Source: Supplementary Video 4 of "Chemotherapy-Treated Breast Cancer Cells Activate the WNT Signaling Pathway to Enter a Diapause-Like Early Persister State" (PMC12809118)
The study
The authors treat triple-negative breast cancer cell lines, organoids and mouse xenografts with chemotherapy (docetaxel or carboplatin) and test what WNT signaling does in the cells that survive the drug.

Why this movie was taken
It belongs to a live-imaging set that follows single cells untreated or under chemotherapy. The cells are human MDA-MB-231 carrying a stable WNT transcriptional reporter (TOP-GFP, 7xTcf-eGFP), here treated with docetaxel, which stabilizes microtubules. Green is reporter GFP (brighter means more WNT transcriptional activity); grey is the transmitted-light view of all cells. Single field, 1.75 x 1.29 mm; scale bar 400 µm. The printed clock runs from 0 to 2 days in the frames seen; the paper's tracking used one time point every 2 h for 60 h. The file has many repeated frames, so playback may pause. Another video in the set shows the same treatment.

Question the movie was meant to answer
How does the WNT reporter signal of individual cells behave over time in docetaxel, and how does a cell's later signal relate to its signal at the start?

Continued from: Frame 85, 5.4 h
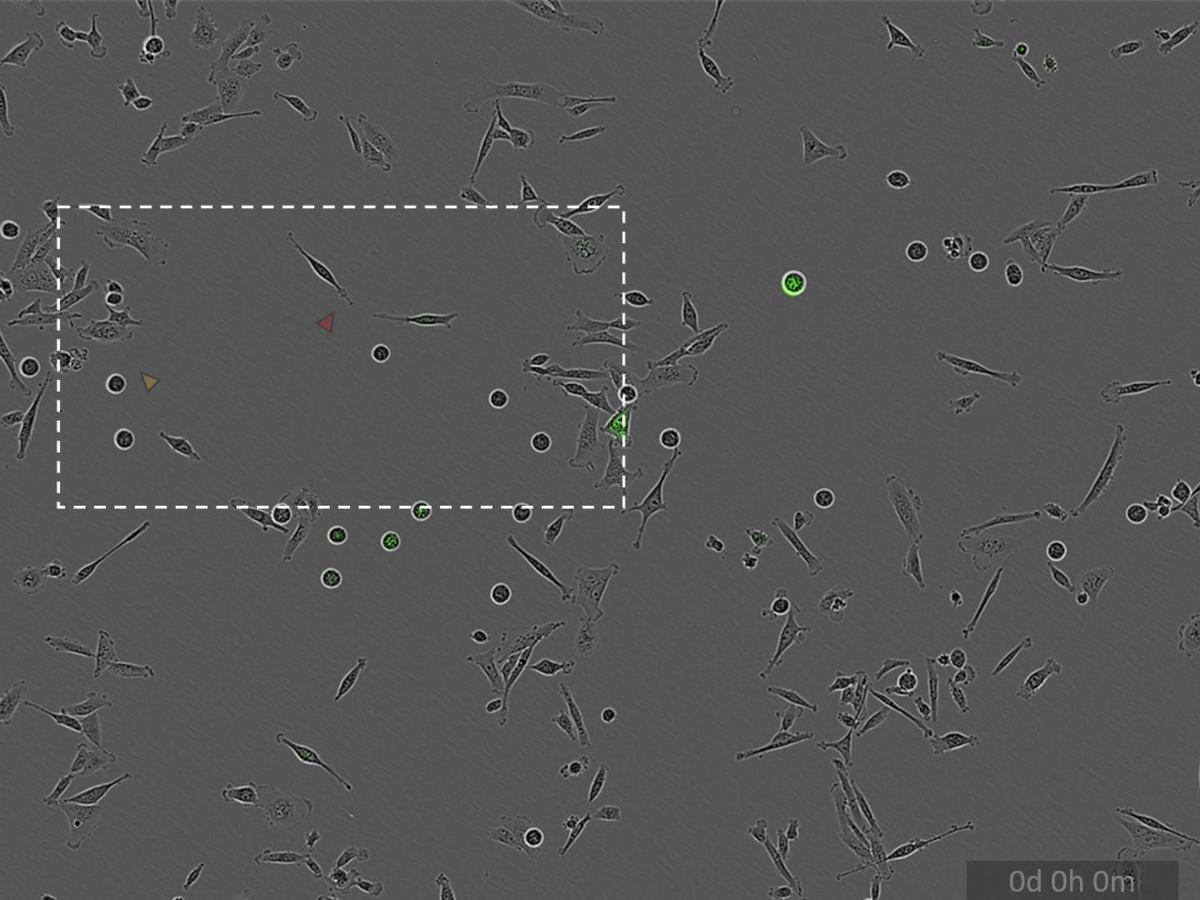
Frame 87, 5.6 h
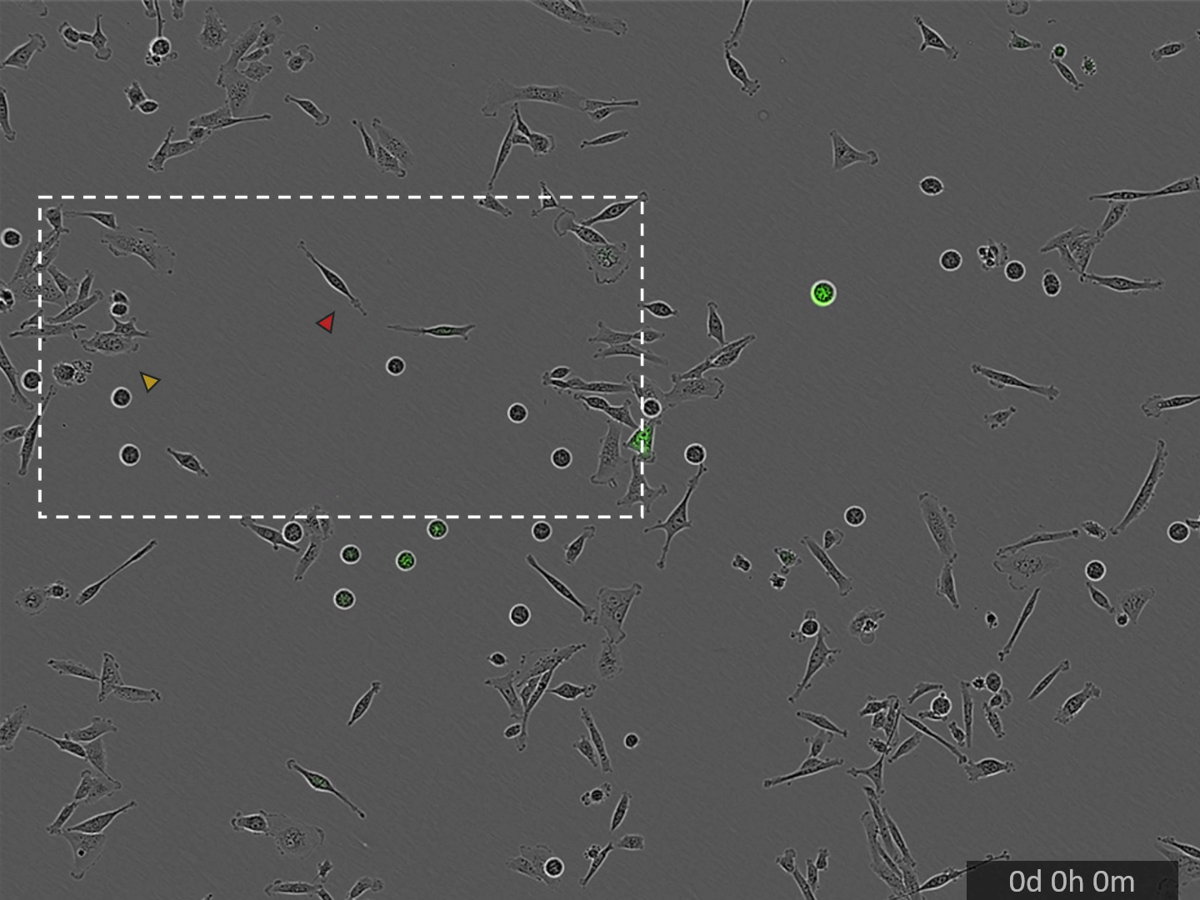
The cells are still at the starting time point: the clock reads 0 h and magnification accounts for all their changes in spacing. None divides, dies, re-spreads or changes its reporter level, so docetaxel's effect remains unread.

The arrowheads are now fully visible but stay put while the cells slide past beneath them. My earlier pairing with the spindle cell and the smooth round cell is therefore provisional until the magnification stops.

Enlargement does show that the neighbourhood is not uniformly reporter-dark. A thin spindle cell carries faint GFP along its body, and a large flattened cell at the edge of the cluster has faint signal gathered in the granular zone around its nucleus. The spindle's signal could be weak TCF-driven transcription or lingering eGFP. The flattened cell's could instead be autofluorescence from lysosomes, although its thicker centre would also concentrate real GFP. Both need following before any later brightening is called new WNT activation.

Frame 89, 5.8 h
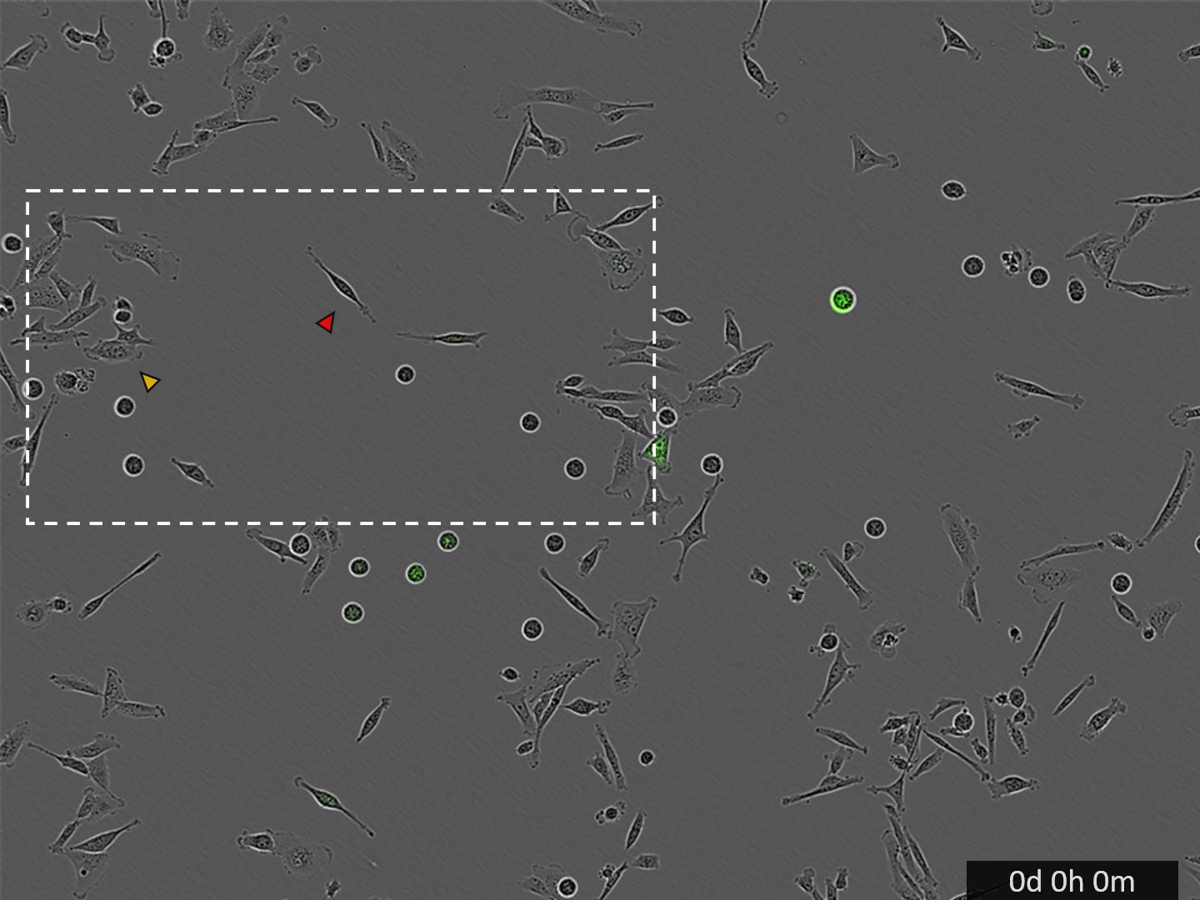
The cells are still at the starting time point: the clock reads 0 h, magnification explains their changed spacing, and none divides, dies, changes shape or changes its reporter GFP. Docetaxel's effect therefore remains unread. The second arrowhead now lies about as close to a flattened cell at the cluster edge as to the smooth round cell, so either could be the intended target; neither shows clear GFP.

The strongly reporting spread cell touches several reporter-dark spread neighbours. WNT ligands generally act over short distances, so cells in contact probably meet similar ligand levels, and exposure alone may not explain who reports. The cells could differ in receptors or β-catenin turnover. Alternatively, a stably integrated reporter can vary in copy number or be silenced, leaving a WNT-active cell dark. Following each cell against its own starting GFP partly controls for this, but a cell that stays dark need not lack WNT activity.

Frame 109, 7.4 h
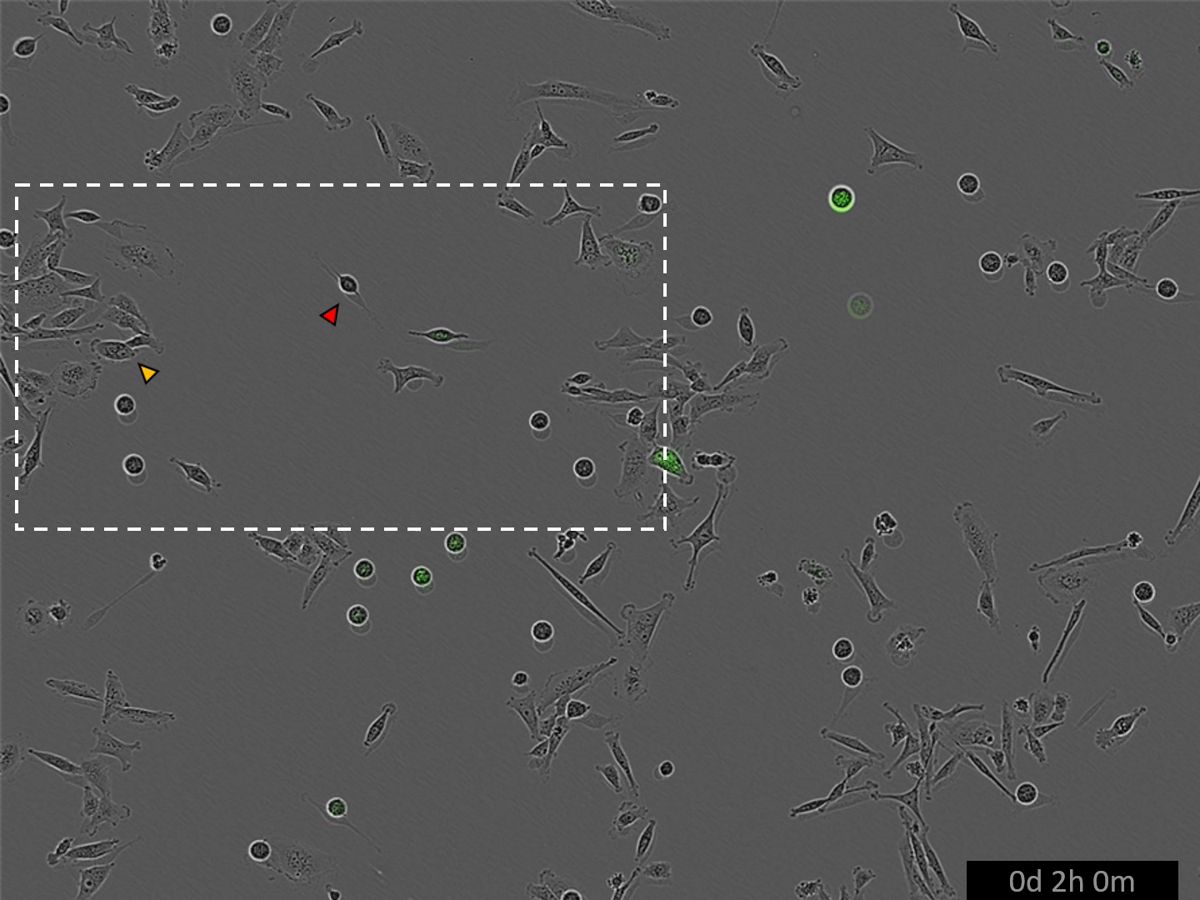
The cells have taken their first real step: the clock now reads 2 h, although a fading trace of the 0 h image is still superimposed. Several attached cells have drawn in or rounded up, including the reporter-dark spindle cell beside the first arrowhead, now a compact body with short tails, and a faintly GFP-positive spindle cell outside the outlined region. This fits mitotic entry, which docetaxel should prolong, but partial detachment would look similar. The second spindle cell's brighter GFP may simply reflect its compact shape.

At least one smooth round cell has flattened, which could be a loosely attached cell settling or a mitotic cell re-spreading; one step cannot tell which. Others have become lobed, probably blebbing. Two lobed cells have apparently been replaced by flattened ones, so my earlier reading of lobed shape as death was too firm.

The strongly reporting round cell has moved several cell diameters, suggesting loose attachment. It, the GFP-positive cluster cell and the four weaker round cells all keep signal; no dark cell has clearly switched on, and 2 h is short for eGFP to accumulate.

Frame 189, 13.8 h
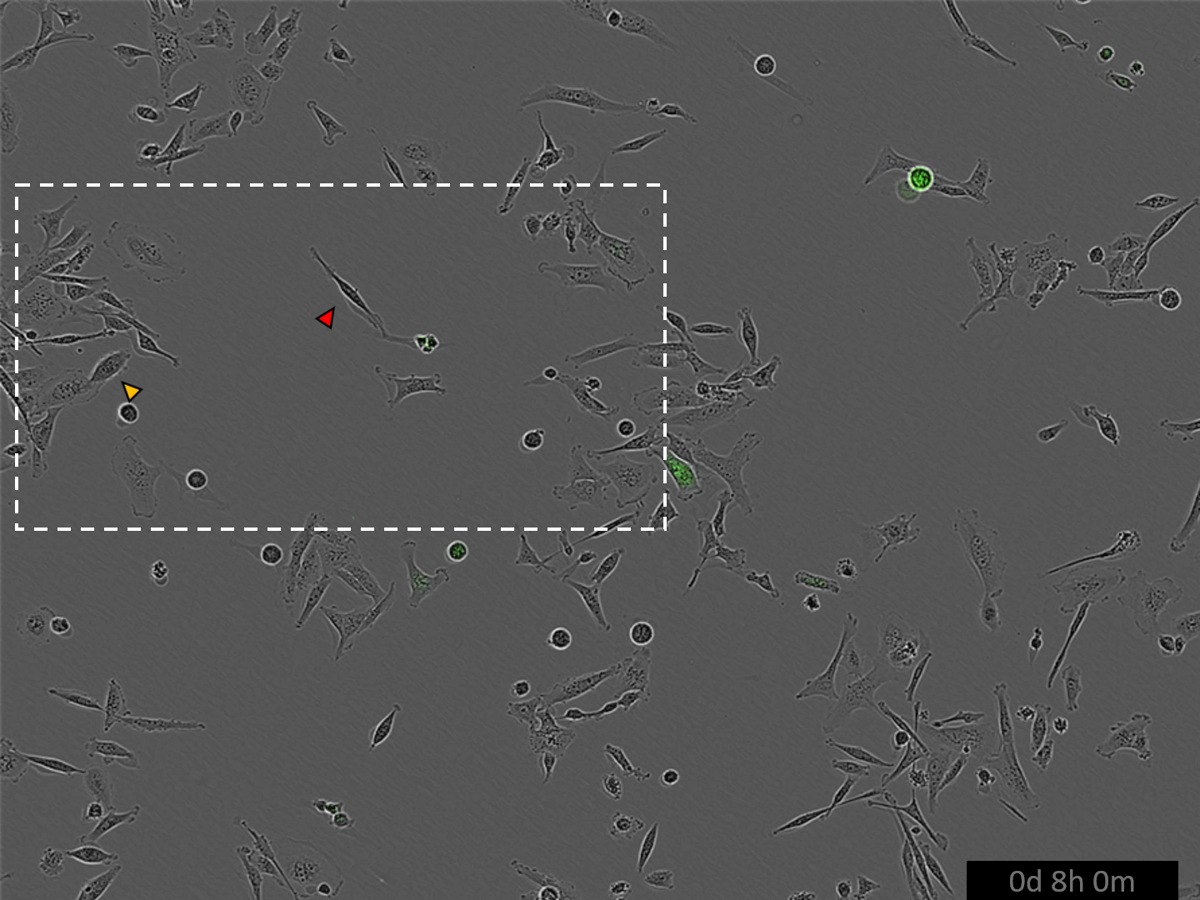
Cells that had rounded are now leaving that state through a lobed phase, which fits mitosis disturbed by docetaxel: over-stabilized microtubules spoil chromosome separation and cytokinesis, so the cortex blebs or pinches irregularly before the cell re-spreads. Between 2 and 8 h, two smooth, reporter-dark round cells inside the outline become lobed, then flatten, so lobed shape often precedes recovery, and many round cells were probably mitotic rather than loosely attached as I suggested.

The first arrowhead's cell looks like a division that failed. Compact at 2 h, it is two slim bodies joined through a small knob at 4 h, then a single dark spindle again by 6 h. A cleavage furrow that regressed would do this and leave two nuclei in one cell, but nuclei are not resolved. Two weakly GFP-positive spindle cells stay round to 6 h and are now lobed into about three parts; their fate is open.

The second arrowhead follows the flattened cluster-edge cell, also dark. The strong round cell and the cluster cell stay bright. Of the four weaker cells, one is still round and GFP-positive, the brightest flattens between 6 and 8 h and becomes dim, and the other two flattened by 4–6 h and are nearly dark. Spreading probably dilutes their GFP. No dark cell has clearly switched on.

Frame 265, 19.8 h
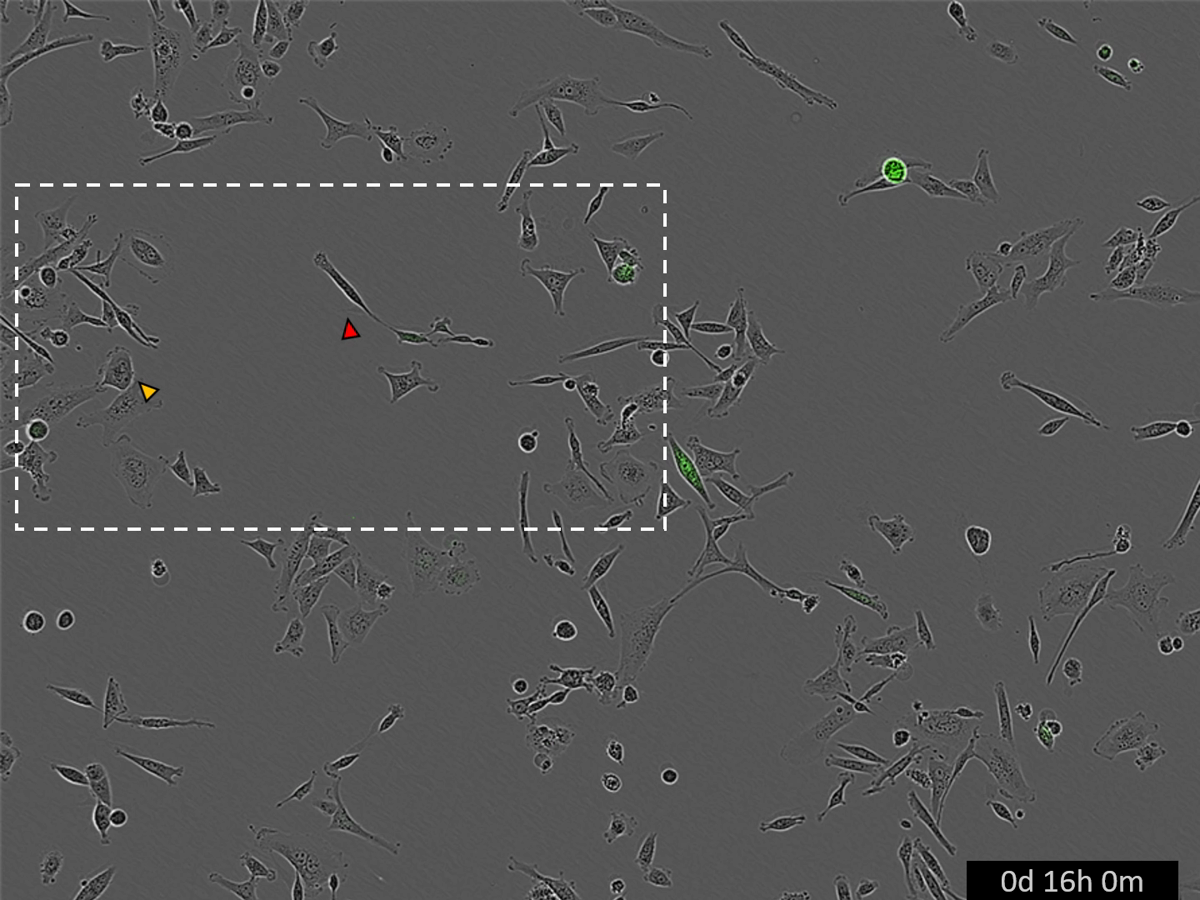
Docetaxel-treated cells keep cycling through rounding and re-spreading, and some divide. The dark round cell below the second arrowhead's flattened cell re-spreads, while a dark spindle nearby rounds at 8 h and is two small cells by 10–12 h. The two weakly GFP-positive spindles that rounded early also re-spread as more than one cell: the one near the first arrowhead's spindle leaves several slim cells touching it, one faintly GFP-positive, and the one outside the outline leaves about three, nearly dark by 12 h. My emphasis on exit without division was too strong; whether chromosomes segregated evenly cannot be seen.

Shape now clearly affects the reporter reading. A large flattened cell at the outline's far end holds dim signal through 12 h, rounds with obvious GFP at 14 h, then turns lobed by 16 h. Concentration of existing eGFP probably explains most of this, so it is weak evidence for WNT induction; a GFP-positive round cell at the opposite end may be similar. Conversely, the last of the four weak round cells is bright and round at 14 h but flat and barely positive at 16 h, a drop too fast for eGFP turnover. It now lies beside the first of them to keep a dim signal after spreading.

The strong round cell and narrowing cluster cell stay bright; both arrowhead cells remain dark.

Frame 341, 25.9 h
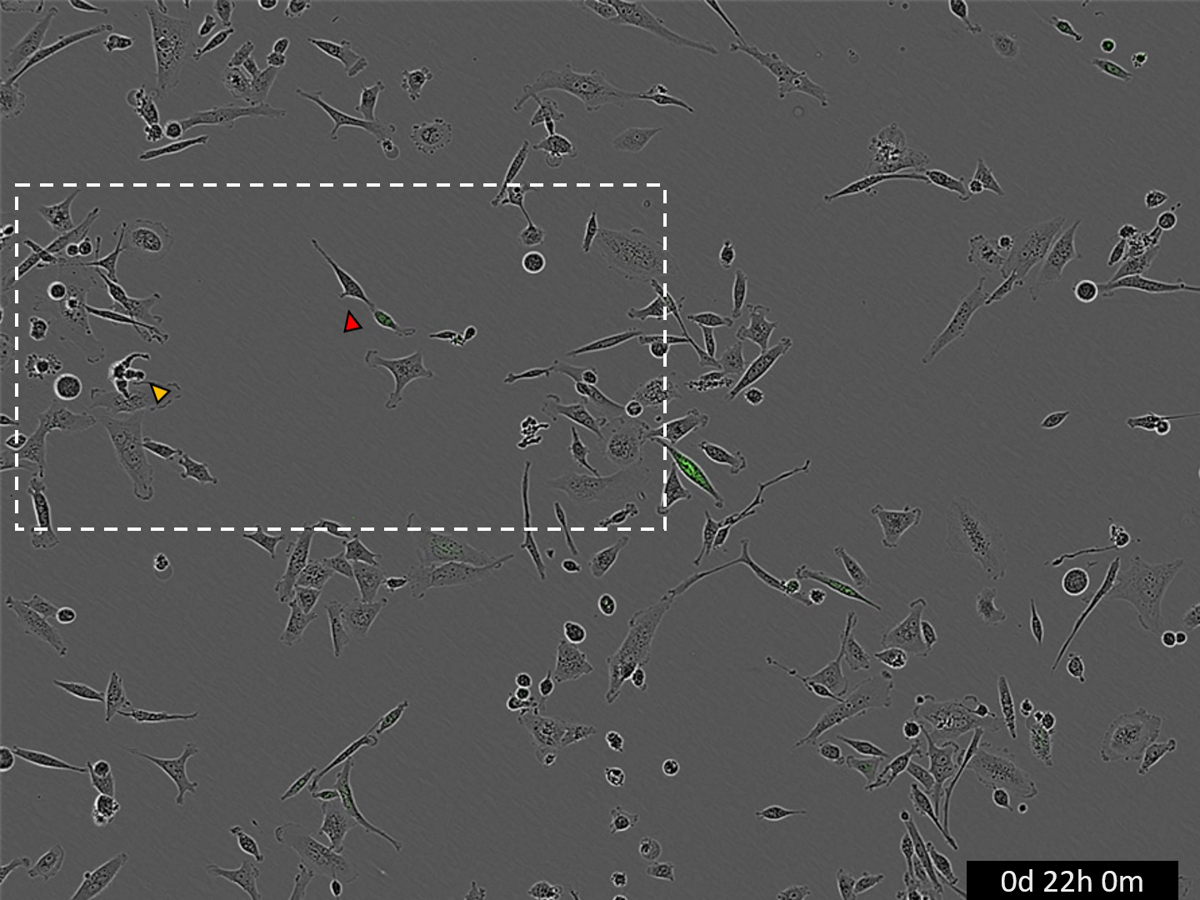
Docetaxel-treated cells are now showing different fates, and the first clear loss of a WNT-high cell comes from death. The strongly reporting round cell, round since the start, blebs at 18 h while still bright, and by 20 h is granular, GFP-negative debris. A drop within 2 h is too fast for eGFP turnover after signaling stops; its membrane probably ruptured and let soluble eGFP leak out. Prolonged rounding then death fits mitotic arrest at least as well as the loose attachment I suggested.

The GFP-positive lobed cell at the outline's far end instead flattens by 18 h, and its signal nearly vanishes, supporting optical dilution over changed transcription. The second arrowhead's dark cell rounds by 20 h and is irregularly blebbed by 22 h, either in disturbed mitotic exit or early death.

The cluster cell stays bright, favouring persistence. A few spindles, including the small one touching the first arrowhead's dark cell, look slightly brighter, but whether TCF activity is rising needs later frames.

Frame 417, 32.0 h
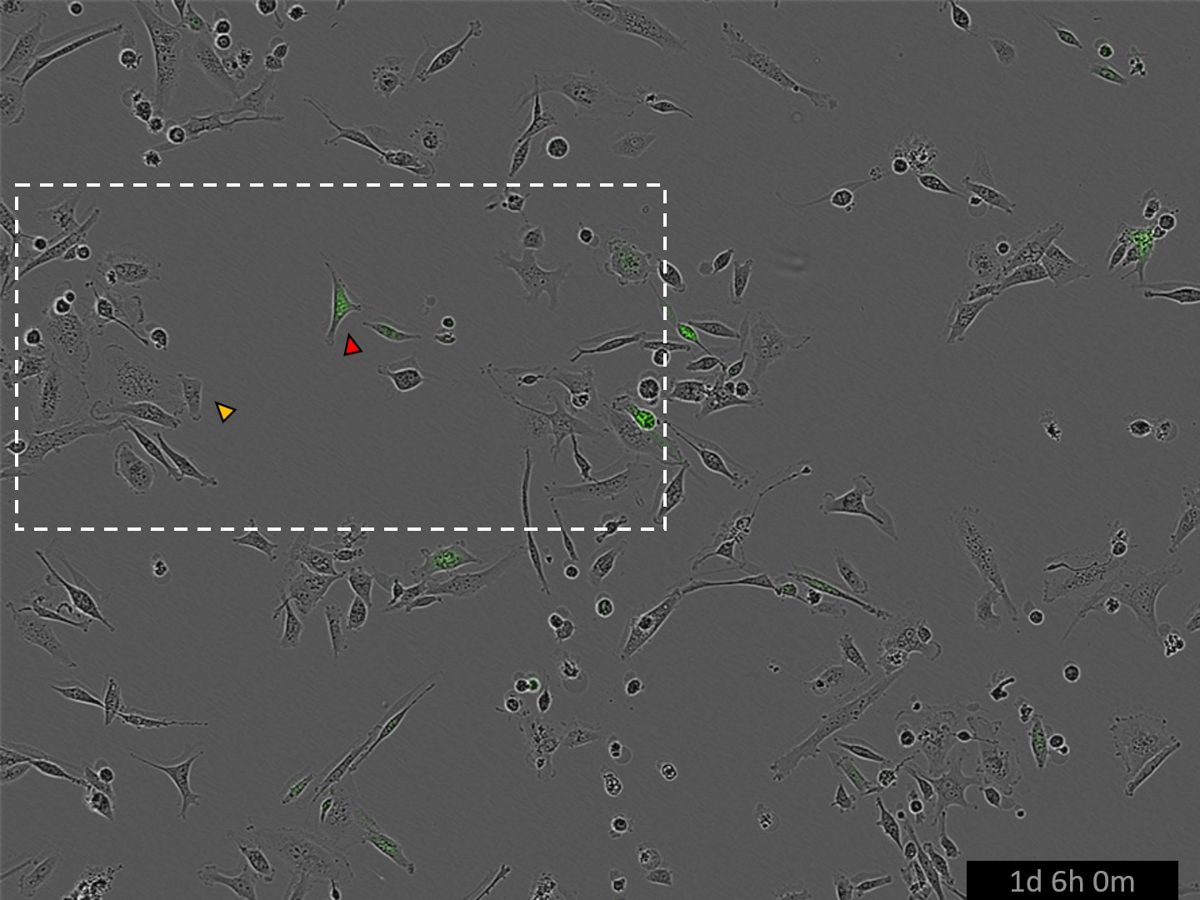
Docetaxel-treated cells that started reporter-dark are now switching on WNT activity. The first arrowhead's cell is still dark at 24 h, shows GFP at 26 h and is clearly bright by 30 h. It stays attached and spread, so optical concentration from rounding cannot explain the rise; because eGFP must be made and mature, TCF-driven transcription probably began hours earlier. The small spindle beside it was positive first, but it descends from the spindle that was faintly GFP-positive at the start, so its signal may be inherited. A short-range WNT signal between them remains untested. A cluster-edge spindle, dark at 20 h, also brightens.

Two flattened cells brighten while spread between 24 and 28 h, but neither began dark. The one inside the outline carried faint patchy signal at 0 h, and the one just below it is one of the four weak round cells or their progeny. Flattening had hidden that reporter state rather than ended it, and signal is now rising again.

The second arrowhead's blebbed cell has left mitosis unevenly, as a broad granular cell and a much smaller one by 24 h; the arrowhead follows the small, dark product. Disturbed mitosis therefore does not ensure prompt activation. The cluster cell has compacted and remains bright. Persistence alone, which I favoured, no longer fits: induction occurs too.

